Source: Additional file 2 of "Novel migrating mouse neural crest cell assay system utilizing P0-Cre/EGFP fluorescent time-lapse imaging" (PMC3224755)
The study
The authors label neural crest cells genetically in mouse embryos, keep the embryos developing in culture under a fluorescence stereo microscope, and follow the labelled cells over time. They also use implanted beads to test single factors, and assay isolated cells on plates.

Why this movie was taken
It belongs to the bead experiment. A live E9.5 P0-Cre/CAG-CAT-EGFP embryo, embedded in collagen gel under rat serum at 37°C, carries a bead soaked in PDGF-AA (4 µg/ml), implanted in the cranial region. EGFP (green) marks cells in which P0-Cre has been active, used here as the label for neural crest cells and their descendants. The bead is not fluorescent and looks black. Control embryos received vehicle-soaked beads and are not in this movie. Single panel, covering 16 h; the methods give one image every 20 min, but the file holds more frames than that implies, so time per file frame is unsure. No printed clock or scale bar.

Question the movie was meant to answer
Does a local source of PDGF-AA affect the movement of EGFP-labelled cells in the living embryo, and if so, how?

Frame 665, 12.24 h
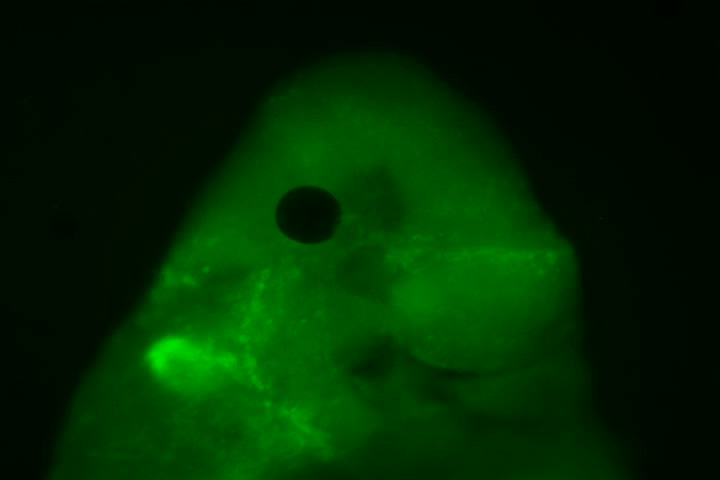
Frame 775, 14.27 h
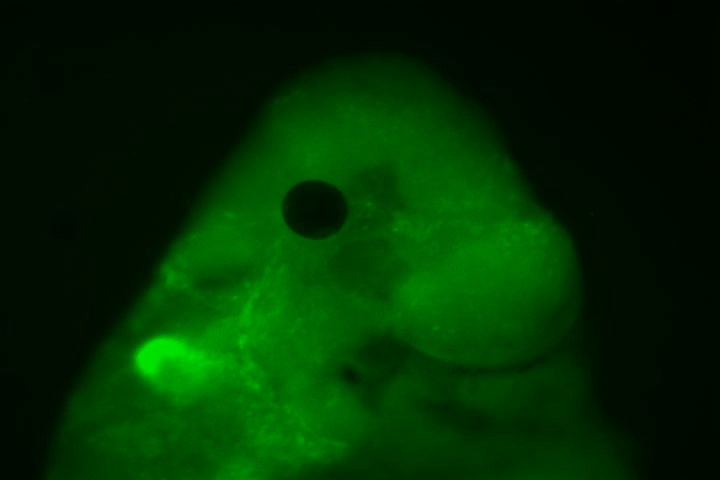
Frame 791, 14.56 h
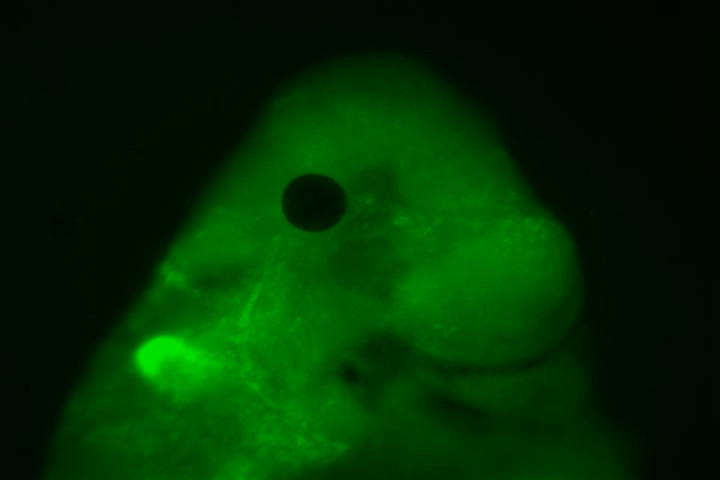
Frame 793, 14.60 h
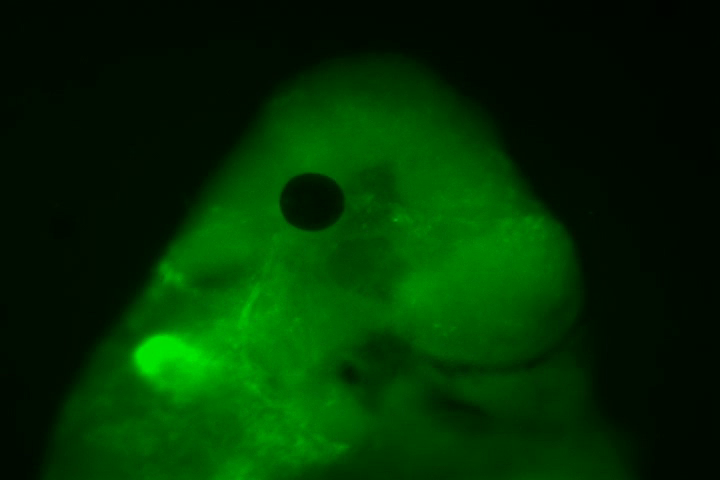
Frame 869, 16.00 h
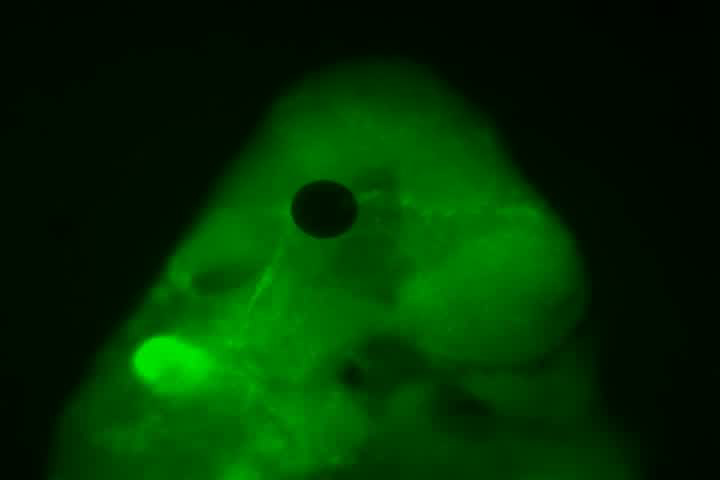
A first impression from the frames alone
Two linear tracks of labelled tissue converge on the bead from opposite sides. Frames: from about 13.7 h a fine, straight track runs from the presumed trigeminal region almost to the bead's ventral margin. By 15.5-16 h a short streak lies on the eye side, roughly in line with the frontonasal file, so the bead sits where the two would meet. Only thin lines approach it, with no collar. Knowledge: crest-derived glial precursors follow cranial nerves, and PDGF-AA can attract PDGFRα-positive crest in other systems. Inference: the bead may lie on the ophthalmic route, or the ligand may recruit cells only along existing tracks. A track-limited response would be more interesting than simple attraction or no effect.

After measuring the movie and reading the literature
Late nerve-like strand reaches a growth-factor bead
Late in this one film a thin green strand runs from the likely trigeminal ganglion to the edge of a PDGF-soaked bead; the film has no matched control, but an ordinary facial nerve branch with its crest-derived cells, formed after the period the authors analysed, explains it best.

The decisive tests cannot be run here: no matched vehicle-bead movie, no off-route bead and no nerve or glial stain exist in the files. What follows is one strand in one embryo.

Late in the film a fine green strand runs from the presumed trigeminal ganglion to the lower-left edge of the PDGF-AA bead. It is real. Its contrast over parallel control lines rises from 4.3 (placebo SD 3.5) at frame 553 to 19.5 (2.6) at 823, then falls to 11.7 (2.9) at 859, and it can be fitted in 19 of 20 images from frame 751. Its lower part appears near frame 650, as a broad stream of labelled cells narrows.

The second track is not confirmed. On the eye side there is one small object, compact for most of the period and a short streak only at the end, where spots already lay at frame 691. A gap separates it from the frontonasal file.

Does the strand answer to the bead? In 19 of 19 fitted images it passes off the bead's centre, by 6.9-20.2 px, and over 18 image pairs its position and slope do not vary with bead movement. This is weak evidence against following: the bead moved little, two of three level correlations lean toward following without reaching significance, and earlier, poorly fitted groups show a steepening with bead movement and a centre-aimed line. The swelling on the strand moved away from the bead before it moved toward it.

The time labels matter. The picture changes mainly every six file frames, which at 20 min per image makes about 48 h. Fig. 5B's bead heights fit a movie step of 100 frames per 5 h 20 min (RMSE 1.4 px), near the predicted 96 (3.9), not about 290 (17). I infer that the published 16 h ends near frame 700, before the strand is complete. The panels were read by eye, and S1 follows another rhythm.

By that nominal age, past E10.5, a trigeminal branch with crest-derived glial precursors is expected: the ophthalmic branch serves forehead and eye, the mouse ganglion has coalesced by E10.5, and Schwann cell precursors crowd nerve fronts. The reader's own alternative, a bead on the ophthalmic route, is best supported at about 60%; identity is inferred.

The paper claims cells converge on the bead (Fig. 5B) but describes no strand. Its control bead sits elsewhere. A track-limited PDGF response stays possible at about 10%. The useful product is a caution about reading late events in this file as 16 h of exposure.

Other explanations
1. PDGF-AA draws labelled cells only along an existing track: about 12%. For: the strand ends at the bead; late shift of the swelling toward it. Against: the swelling earlier moved away; outward movement is also normal; no control.
2. PDGF-AA, or any bead or wound, deflects a nerve or holds it by contact: about 13%. For: the strand meets the bead; early steepening when the bead moved (poor fit). Against: no link in 18 image pairs, at low power.
3. Not a nerve (labelled cells along a vessel, a crease, a tension line): about 12%. A tension line tied to the bead should swing with it; none was detected. Vessel and crease are not excluded.
4. Focus, gain or codec artefact: about 3%. Background rose from 95 to 119 grey levels, but contrast over parallel lines rose 2.7-fold (frame 859) to 4.6-fold (frame 823) over frame 553. Focus may contribute to the rise and fall.
Eye-side streak: most simply one or a few labelled cells; not shown to be a track.

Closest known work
Nearest: PMC3224755 (opened), the source: same movie, claims attraction of labelled cells to the bead; the strand is not described.
Nearest for the explanation: PMC6443887 (opened by passages), review: crest cells become Schwann cell precursors inside nascent nerves and are abundant at nerve fronts. Same: crest-lineage cells lining up along a nerve. Differs: no bead, not this site.
PMC12070061 (opened by passages): chick trigeminal ganglion; the ophthalmic branch goes to forehead and eye region; crest also gives glia. Differs: species, N-cadherin.
PMC11978919 (opened by passages): chick ophthalmic lobe and eye innervation. Differs: no PDGF.
PMC3352890 (opened by passages): mouse corneal nerves come from ophthalmic and maxillary branches. Differs: later stages.
PMC8126478 (opened by passages): mouse trigeminal ganglion coalesced by E10.5. Supports timing.
PMC7667248 (opened by passages): PDGFR alpha/beta loss changes crest stream shape in mouse. Differs: no bead, no nerve.
PMC7768483 (opened by passages): Gbx2 in trigeminal crest; different question.
PMC5536867 (search result only): PDGF and contact inhibition in crest.
Left as new: only the description of this strand in this file, in one embryo, and the time-axis caution. No paper found reports cells reaching a PDGF bead along a nerve; openly licensed papers only were searched.

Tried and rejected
Codec artefact: rejected, the strand is in many non-blocky images. Global brightening alone: rejected by parallel placebo lines. Bead-following: no link in 18 image pairs or 19 levels, low power; my first version rested on one 8.7 px bead shift and is replaced by this. Steady travel of a cell to the bead: not supported, the swelling moved both ways. Continuous eye-side track: rejected. First registration failed on a library call (23); the repeat (29) is whole-pixel, and residual tissue motion up to about 2 px was measured and removed from the x tests. Cell speeds were not used because no scale bar could be measured. S1 as control: rejected, different view.

